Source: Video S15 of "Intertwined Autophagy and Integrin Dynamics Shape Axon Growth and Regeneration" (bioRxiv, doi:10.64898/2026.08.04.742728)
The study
The authors culture explants of dorsal root ganglia from adult mice on laminin for three days, film vesicles in the living axons, and test how autophagy and integrins (adhesion receptors) relate to each other and to axon growth and regrowth after cutting.

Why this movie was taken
It belongs to a set of four (Videos S13–S16) in which integrins are manipulated: control, aggrecan (integrin inactivator), manganese (Mn²⁺, integrin activator), and both. The caption gives only the number; by order this should be Mn²⁺, applied for 3 h before filming, but that is not certain. The mice express LC3B tagged with both RFP and EGFP. Autophagosomes show both colours (yellow); autolysosomes, which are acidic, show red only because EGFP is quenched. Single panel, distal part of an axon, spinning disk confocal, 63× objective, 1 frame per second for 2 min. Scale bar probably 10 µm, as in the matching figure. The direction of the axon tip is not labelled.

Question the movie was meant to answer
With integrins manipulated in this way, how many autophagic vesicles of each colour are in the distal axon, and do they move, how far and in which direction?

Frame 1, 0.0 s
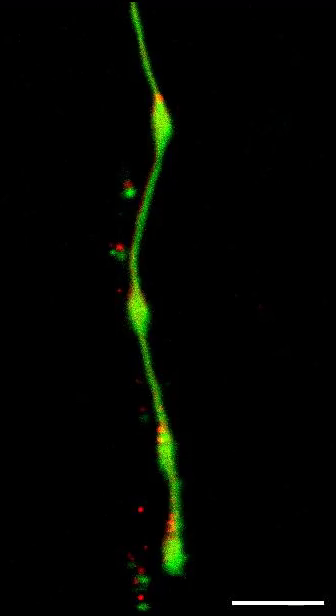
This is the distal part of an adult sensory axon on laminin, to which it adheres through integrins. In neurons generally, autophagosomes form mainly in the distal axon, enclose worn organelles and proteins, then fuse with late endosomes and lysosomes as dynein carries them along microtubules toward the cell body. Tandem LC3B reports this maturation: RFP survives acid, while EGFP is quenched. The experiment asks whether changing integrin activity, here probably activating it with Mn²⁺, alters the number, acidity or transport of these vesicles.

The axon is continuous but beaded, with thin shafts linking several swellings, and it ends in a blunt bulb without visible spread lamella or filopodia. This bulb is probably the tip, though the axon could also leave the focal plane there. Diffuse EGFP fills the shaft and swellings, as expected for soluble, unlipidated LC3B. RFP-rich vesicles are few and clustered: in the neck beside the terminal bulb, along the next swelling, and at the edge of the farthest one. They are probably autolysosomes or maturing autophagosomes, but overlying cytosolic EGFP and an apparent offset between channels make the two hard to separate. Isolated spots beside the axon may be shed fragments. Movement cannot yet be judged.

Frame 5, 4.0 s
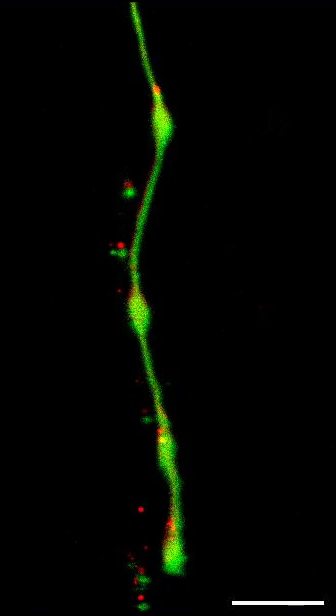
The axon starts to move one vesicle out of the farthest swelling and into the thin shaft beyond it, away from the blunt end. If that end is the tip, this is retrograde, toward the cell body. The RFP-rich vesicle at the swelling's edge first dips back slightly, then advances about 1 µm between 1 and 4 s, assuming a 10 µm scale bar. That is roughly 0.3–0.4 µm/s, within the range reported for dynein-driven autophagosomes in other neurons. Diffusion is unlikely to carry an organelle so steadily, and the swelling itself stays put, so the axon is not simply sliding. Dynein is probably pulling the vesicle along microtubules after a brief pause, though no motor is labelled.

The vesicles beside the terminal bulb and in the next swelling only shift locally, without clear net travel. They may be docked, crowded or engaged by opposing motors. The moving vesicle's acidity remains uncertain, because cytosolic EGFP overlaps it.

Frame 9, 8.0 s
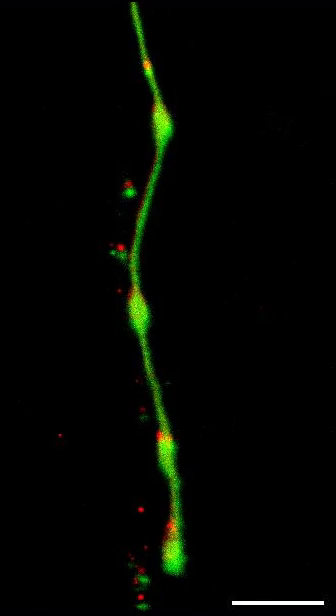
The axon carries the departing vesicle on without reversal: it covers nearly 3 µm of thin shaft between 4 and 8 s, at roughly 0.7–1 µm/s until 7 s, then slows to about 0.3 µm/s. The faster run once it is clear of the swelling fits processive dynein transport; the final slowing could be a brief stall or opposing kinesin.

An EGFP-bright patch now travels just behind the vesicle. Stationary spots beside the axon show a similar offset of about 1 µm between RFP and EGFP in the same direction, so the patch is probably the vesicle's own EGFP, misplaced by channel registration. That favours an autophagosome or incompletely acidified vesicle over a fully acidic autolysosome.

In the swelling nearest the terminal bulb, a faint RFP-rich vesicle seems to slip from the neck toward the bulb and join the cluster at its shoulder, possibly a short anterograde move. The vesicles beside the bulb remain nearly in place, so transport differs between neighbouring vesicles.

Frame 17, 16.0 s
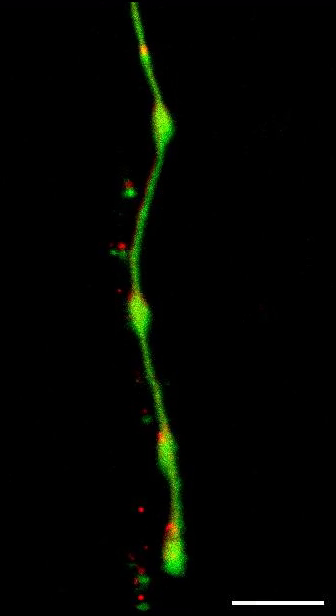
The axon keeps moving the same vesicle away from the blunt end, but the fast run has ended: it covers only about 1.7 µm in 8 s, at roughly 0.3 µm/s until 13 s and about 0.1 µm/s afterward. It does not reverse. The slowing seen at 8 s was therefore more than a brief stall; fewer engaged dyneins, opposing kinesin, or an obstacle in the narrow shaft could explain it. The EGFP-bright patch still trails it, keeping an incompletely acidified vesicle the likelier reading, though it could also be cytosol in a slight widening of the shaft.

In the swelling nearest the terminal bulb, a faint RFP-containing vesicle appears in the neck about 2 µm beyond the cluster at 12 s, then lies closer to the cluster by 15 s. It probably made a short back-and-forth excursion, as bidirectional motors would produce, although arrival from the shaft is possible. The brighter vesicles there and beside the bulb stay put.

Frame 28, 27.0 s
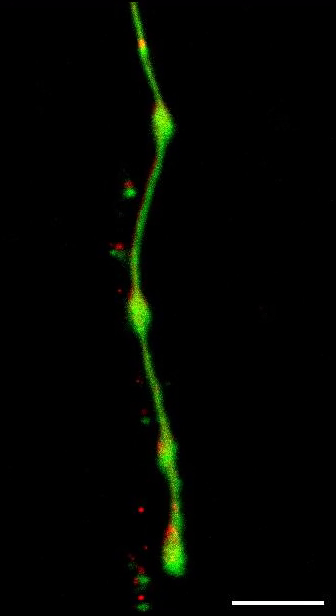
The axon now moves vesicles toward the blunt end as well. The RFP-rich cluster in the swelling nearest the terminal bulb stretches bulbward at 20 s, and a small RFP-containing vesicle then runs about 4 µm along the shaft from 21 to 26 s, at roughly 0.5-1.2 µm/s, before pausing about 2 µm short of the bulb's cluster. This run without reversal suggests kinesin transport; if the bulb is the tip, it is anterograde. In other neurons kinesin stays bound to autophagosomes but is normally autoinhibited while dynein carries them [PMC10304398], so it may have been released here. A weak EGFP patch keeps pace about 1 µm bulbward, the usual channel offset, so the vesicle is probably incompletely acidified.

The RFP left in the swelling creeps about 1 µm bulbward and dims from about 20 s, which fits the loss of that member. The cluster beside the bulb stays largely in place.

The vesicle that left the farthest swelling has nearly stalled, gaining only about 0.7 µm in 11 s, so opposing motors or an obstacle remain plausible.

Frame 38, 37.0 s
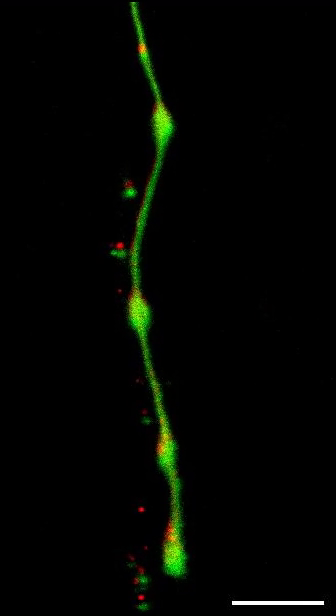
The small vesicle that had run toward the terminal bulb now turns back before reaching its cluster and returns to the swelling it left. It rests about 2 µm short of the cluster until 29 s, then covers about 7 µm away from the bulb by 35 s, at roughly 1.2 µm/s, probably on dynein; if the bulb is the tip, this is retrograde. Its weak EGFP patch returns with it about 1 µm bulbward, again suggesting incomplete acidification. The swelling's RFP brightens and extends into the far neck by 36-37 s, as expected if the vesicle has rejoined or passed the cluster.

The vesicle that left the farthest swelling hovers in the shaft. It slips about 0.8 µm back toward the blunt end between 27 and 30 s, regains roughly 0.5 µm by 35 s, then falls back slightly. The neighbouring swelling stays put, so the axon is not carrying it. This back-and-forth favours kinesin and dynein pulling in opposition over a vesicle simply wedged against an obstacle, although elastic recoil from a tether is possible.

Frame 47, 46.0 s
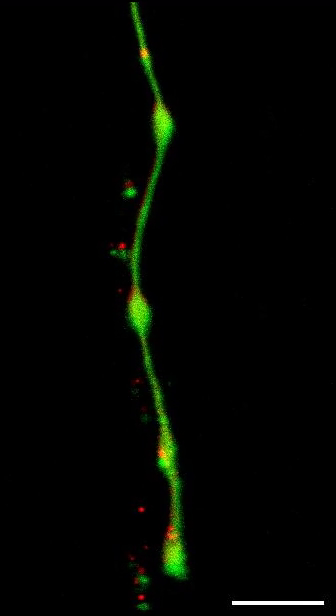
The axon still keeps the vesicle that left the farthest swelling in a contest rather than in transport. It creeps about 0.3 µm away from the blunt end up to 44 s, then slips back roughly 0.8 µm by 46 s, while the neighbouring swelling stays put. This second backward slip strengthens the case for opposing kinesin and dynein, or for recoil on a tether, over simple wedging.

In the shaft just beyond the swelling nearest the bulb, a faint RFP vesicle becomes distinct at 39 s, creeps about 1 µm bulbward by 43 s, then stalls about 4 µm from the swelling's main vesicle. A clear EGFP patch accompanies it at the usual channel offset, so it is probably an autophagosome. It may be the vesicle that made the earlier round trip, having passed through the swelling, but its path there is hidden.

The main vesicle in that swelling moves about 0.5-0.9 µm bulbward and becomes more compact. A distinct EGFP-bright patch emerges about 1 µm bulbward of it, suggesting incomplete acidification here too, though concentrated cytosol could look similar. The vesicles beside the bulb only rearrange locally.

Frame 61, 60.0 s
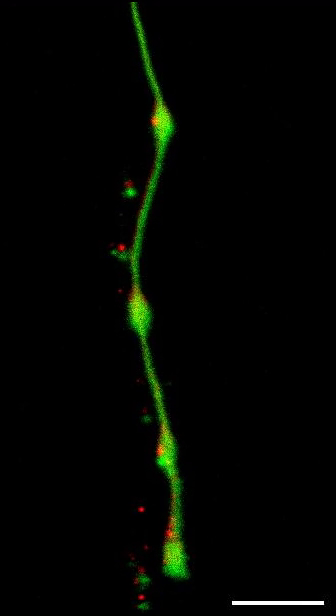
The axon now sends the contested vesicle on a run toward the blunt end, probably by kinesin, returning it to the swelling it left in the first seconds. It covers about 7 µm without reversing between 46 and 55 s, at roughly 0.5 µm/s until 51 s and about 1 µm/s into the swelling, then slows along the edge. Recoil on a tether would be expected to fade with distance, so this accelerating run favours a motor switch. If the blunt end is the tip, it is anterograde. The EGFP-bright patch stays on the vesicle's bulbward side despite the reversal, supporting incomplete acidification.

The swelling nearest the bulb exchanges vesicles at both ends. The EGFP-bearing vesicle stalled beyond it resumes and enters by about 54 s. On the other side RFP spreads bulbward from the main vesicle from 47 s, and a small vesicle has gone about 5 µm toward the bulb by 60 s. RFP also appears in the far neck from 56 s, perhaps a member starting out the other way.

A fainter RFP vesicle travels away from the bulb into the middle swelling between 56 and 60 s, at about 1 µm/s, probably on dynein.

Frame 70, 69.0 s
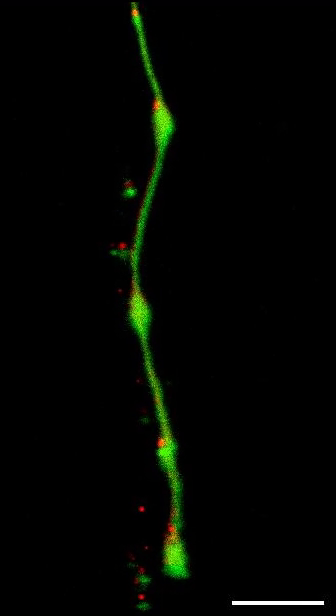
The axon now brings in another vesicle from the shaft beyond the farthest swelling. Its EGFP-bright part comes into view at 64 s, followed by RFP at 66 s, and it advances about 0.5 µm toward the blunt end by 69 s. If that end is the tip, this vesicle is arriving anterogradely, probably on kinesin. The EGFP again lies bulbward by the usual channel offset, suggesting incomplete acidification.

The vesicle that returned to the farthest swelling turns round again, moving about 1.5 µm away from the blunt end by 63 s, slipping back roughly 0.9 µm, then regaining about 1 µm. Both motors probably remain engaged.

Vesicles leave the nearest swelling in both directions. The small one heading bulbward reaches 55 µm-scale travel's end by about 62 s, having moved another 1 µm, then creeps up to the bulb's cluster without a visible EGFP patch. Another moves about 3 µm away from the bulb into the shaft by 66 s, with an EGFP patch at the usual offset, then hesitates. The main vesicle drifts about 0.8 µm away from the bulb with its EGFP-bright patch. The faint vesicle in the middle swelling reaches its far end by 62 s and pauses.

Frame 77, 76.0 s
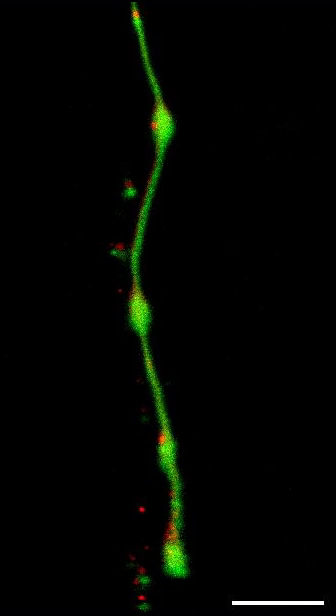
The axon carries a small vesicle on through the shaft between the middle swelling and the one nearest the bulb. Having hesitated until about 70 s, it travels about 3 µm farther from the bulb between 71 and 76 s without reversing. At 0.5-0.6 µm/s, this fits a dynein run, retrograde if the bulb is the tip. An EGFP patch follows about 1 µm bulbward, the usual channel offset, so it is probably an incompletely acidified autophagosome.

The vesicle in the farthest swelling reaches the neck at 70 s, then jumps about 3 µm bulbward by 73 s, slips back roughly 1 µm, and rests along the swelling's side from 75 s. The swelling stays put. Its peak speed, about 1.6 µm/s, is fast for kinesin-1 but matches single kinesin-3 motors in vitro [PMC7939386]; elastic recoil as dynein lets go is also possible.

The bulb cluster spreads along its neck. A faint RFP spot, with EGFP at the usual offset, becomes distinct farther out in the shaft at 74 s. A weak trace leads back to the nearest swelling, not to the cluster, so it probably crept in from there. The vesicle that was entering from the shaft beyond has nearly stalled.

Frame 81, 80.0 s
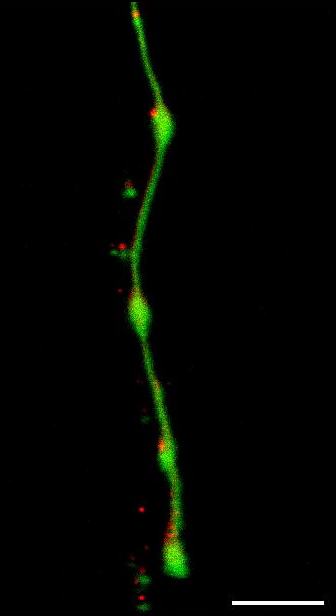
The axon now reverses the small vesicle in the shaft between the middle swelling and the one nearest the bulb. After creeping slightly farther from the bulb until 77 s, it runs about 2.5 µm bulbward by 79 s, at roughly 1.3 µm/s, then pauses. That undoes most of what it had gained since 71 s, so the dynein-like movement was not a lasting commitment. The turn within about a second, and the faster return, fit a switch to kinesin, anterograde if the bulb is the tip.

The vesicle in the farthest swelling turns the other way. It wavers until 78 s, then moves about 1.4 µm away from the bulb to the swelling's shoulder, as if dynein has regained control. Two vesicles switching oppositely within seconds suggests that direction is set on each vesicle rather than axon-wide.

In the nearest swelling, the main vesicle drifts about 0.8 µm bulbward, apparently with its EGFP-bright patch. The bulb cluster and the spot in its neck stay nearly in place, and the vesicle beyond the farthest swelling stays stalled.

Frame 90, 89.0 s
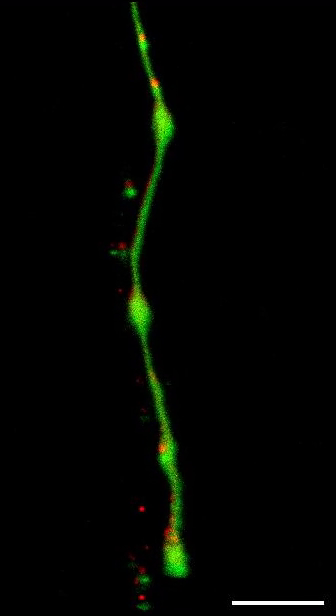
The axon now drives two vesicles toward each other along the same stretch of shaft. The one in the farthest swelling wavers at its shoulder until 84 s, then leaves away from the blunt end, covering about 2.3 µm by 89 s at roughly 0.5 µm/s, as if dynein has prevailed again. The vesicle stalled farther up resumes its bulbward run after 82 s, peaks near 0.8 µm/s and slows, gaining about 2.5 µm, probably on kinesin. The gap halves to about 5 µm. Opposite runs in one shaft strengthen the case for vesicle-by-vesicle control of direction. Both carry an EGFP-bright patch bulbward by the usual channel offset; it reappears on the departing vesicle as it clears the swelling's bright cytosol. Both are therefore probably incompletely acidified.

Beyond the middle swelling, a faint RFP vesicle runs about 6 µm away from the bulb between 79 and 87 s, at roughly 0.8 µm/s, without a visible EGFP patch. It may be the one that crossed that swelling earlier, and could be a more acidic vesicle leaving on dynein.

The small vesicle beyond the nearest swelling creeps about 2.5 µm away from the bulb by 86 s, then slips partly back by 89 s.

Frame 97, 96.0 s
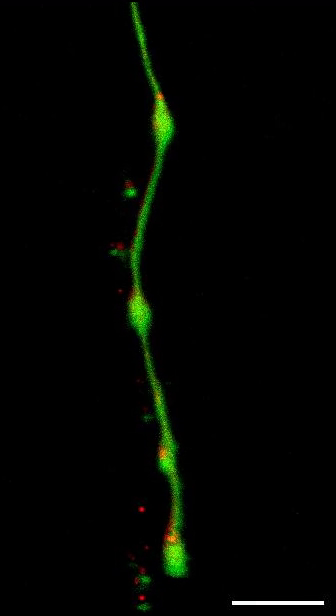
The axon now moves both vesicles at the farthest swelling bulbward, probably on kinesin. The one that had left reverses at about 90 s, moves at roughly 1.3 µm/s to 92 s, slows along the shoulder, then continues inward, covering 4-4.5 µm. It fades inside, perhaps under cytosolic EGFP or out of focus. The vesicle behind it follows about 6.5 µm to the neck, accelerating from roughly 0.6 to 1.5-2 µm/s. Its EGFP-bright patch keeps pace about 1 µm ahead, again suggesting incomplete acidification. The two have not fused.

Smaller moves run the same way: the faint vesicle in the next shaft shifts about 2 µm bulbward, the nearest swelling's vesicle about 0.5 µm, and the spots in the bulb's neck are lost, probably into the cluster. The swellings stay put, so the axon is not sliding. This shared direction, anterograde if the bulb is the tip, may be chance, but tempers my case for purely vesicle-by-vesicle control.

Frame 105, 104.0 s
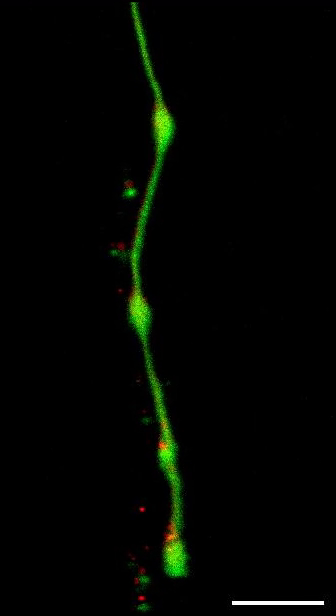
The bulbward movement shared by several vesicles at 96 s does not last, which favours chance over an axon-wide signal. In the nearest swelling, the main vesicle creeps about 0.9 µm away from the bulb by 103 s, near 0.1 µm/s. Its EGFP-bright patch makes a similar shift, again suggesting incomplete acidification. Such slow drift is more like a tethered or crowded vesicle with few engaged motors than a dynein run.

The faint vesicle in the shaft beyond goes the other way. It edges about 1 µm bulbward until 103 s, then appears some 2 µm farther on at 104 s, probably a kinesin burst, though one frame cannot confirm it is the same vesicle.

On the nearest swelling's bulbward side, a faint RFP spot moves about 1 µm out by 99 s and seems to return by 101 s, another possible two-way excursion.

The vesicle at the farthest swelling's neck enters by 97 s. RFP then appears at different places along the edge, so the two vesicles there can no longer be told apart, and fusion cannot be judged.

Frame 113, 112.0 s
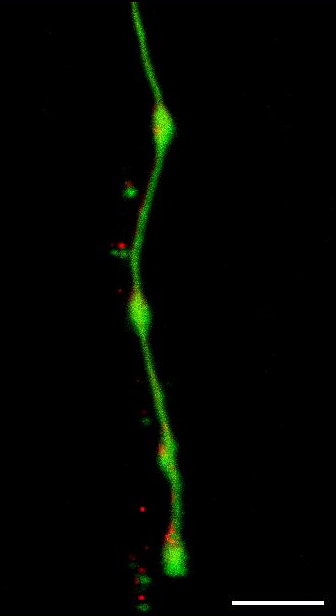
The axon's vesicles mostly still shuffle rather than commit. In the swelling nearest the bulb, the main vesicle moves about 0.4 µm bulbward by 112 s, undoing part of its earlier slow drift. Back-and-forth over such short distances fits a tethered or crowded vesicle with few engaged motors.

The cluster beside the bulb stretches shaftward at 109-110 s, and a faint RFP spot then lies about 1.5 µm beyond it at 111 s and about 1 µm farther at 112 s. This probably is a member pulled away at just over 1 µm/s, as by dynein, though the spot is close to the noise. The rest of the cluster stays in the neck.

In the farthest swelling, one RFP vesicle becomes clear along the edge from about 107 s and advances about 0.8 µm bulbward by 112 s. No second one is visible, at the neck or elsewhere; the other may have left focus or be hidden, and fusion cannot be judged.

In the shaft beyond the nearest swelling, a faint vesicle moves about 2.5 µm away from the bulb between 106 and 111 s. Whether it is the one that seemed to burst bulbward at 104 s is unclear.

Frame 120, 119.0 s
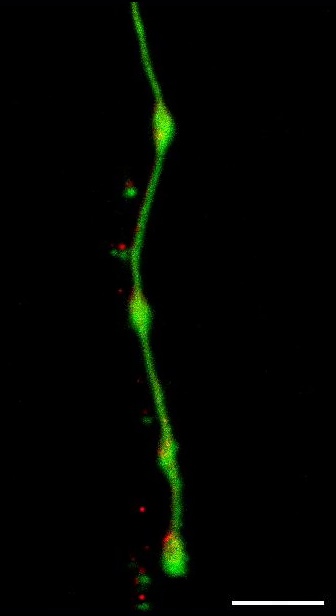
The axon ends the movie with its vesicles still rearranging locally. The cluster beside the bulb draws together: its shaftward end withdraws about 1 µm between 112 and 116 s, leaving a compact cap on the bulb's shoulder, probably pulled by kinesin or crowded there. The faint spot that seemed to leave it lies about 2 µm farther away at 113 s, then is lost near the nearest swelling, so a dynein-driven departure remains likely but unproven.

In the nearest swelling, the main vesicle shifts about 0.5 µm bulbward by 117 s. Its more yellow look probably reflects overlap with cytosolic EGFP, not lost acidity. In the farthest swelling, the visible vesicle advances about 1 µm bulbward by 114 s and slips back about half of that by 116 s.

Over two minutes, this axon kept few vesicles moving both ways, with little lasting export. Allowing for the constant channel offset, most of the travelling vesicles carry EGFP and so are incompletely acidified, whereas the cluster beside the bulb was for most of the movie far richer in RFP than in EGFP, as autolysosomes would be. One axon cannot attribute this to integrin activation.

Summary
This adult sensory axon holds a few LC3B-labelled vesicles, mostly at swellings and beside a blunt terminal bulb. In neurons generally, such vesicles form distally and acidify while dynein carries them toward the cell body. Here most shuttle. One leaves the farthest swelling at 1-4 s, moves about 6 µm away from the bulb by 27 s, hovers, and runs about 7 µm back between 46 and 55 s. It sets out again by 89 s and returns by 96 s. A second enters from the shaft beyond at 64-66 s and reaches that swelling by about 97 s. A small vesicle leaves the swelling nearest the bulb at 20 s, stops 2 µm short of the bulb's cluster, and is back by 35 s. From 47 s that swelling sends one vesicle to the bulb and, later, another about 7 µm the other way. The swellings stay put, so these are vesicle movements, probably driven by opposing dynein and kinesin. The tip does not clearly advance.

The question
The movie answers partly. I estimate seven to ten RFP-containing vesicles; clusters do not fully resolve and some identities are lost. RFP and EGFP are offset by a constant 0.9 µm or so. Allowing for that, at least five vesicles probably retain EGFP: the two at the farthest swelling, the main one in the nearest swelling, and small ones in the shafts (8, 27, 46, 76, 89 s). The cluster beside the bulb is RFP-rich without matching EGFP through most of the movie, so it probably includes autolysosomes; a faint vesicle running away from the bulb at 79-87 s also lacks visible EGFP. Autofluorescence and bright cytosol limit certainty. Runs cover 2-7 µm at about 0.5-1.7 µm/s in both directions, with little lasting export (27, 35, 55, 89, 96 s). "Retrograde" assumes the bulb is the tip, as the layout of the companion movies suggests. In Video S13, by order the control, one vesicle travels about 12 µm away from the tip in 18 s, but single axons cannot show an integrin effect.

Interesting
1. The axon returns vesicles to the swelling they left: one twice at the farthest swelling, another at 20-35 s at the nearest. Swellings may be sites where vesicles pause and switch motors, or simply obstacles. The returns are clear; the cause is uncertain. Test: map reversals against swellings in many axons, with microtubule plus-ends labelled and dynein or kinesin inhibited acutely.

2. Neighbouring vesicles move oppositely, approaching each other in one shaft at 82-89 s, then share a direction by 96 s. Direction is probably set on each vesicle, with occasional coincidence. In other neurons kinesin and dynein both stay on autophagosomes, and an adaptor imbalance involving JIP4 causes frequent reversals [PMC10304398]. I am moderately confident. Test: track pairs for correlated reversals and image adaptors alongside LC3B.

3. The RFP-rich, EGFP-poor vesicles sit at the bulb's shaftward shoulder, while the EGFP-bearing ones travel. If the bulb is the tip, acidic vesicles have accumulated distally instead of leaving, perhaps because this is a stalled or retraction-like ending. Confidence is low: the axon may leave focus there. Test: add a lysosomal pH dye, image membrane and actin in three dimensions, and compare growing with stalled tips under all four treatments.

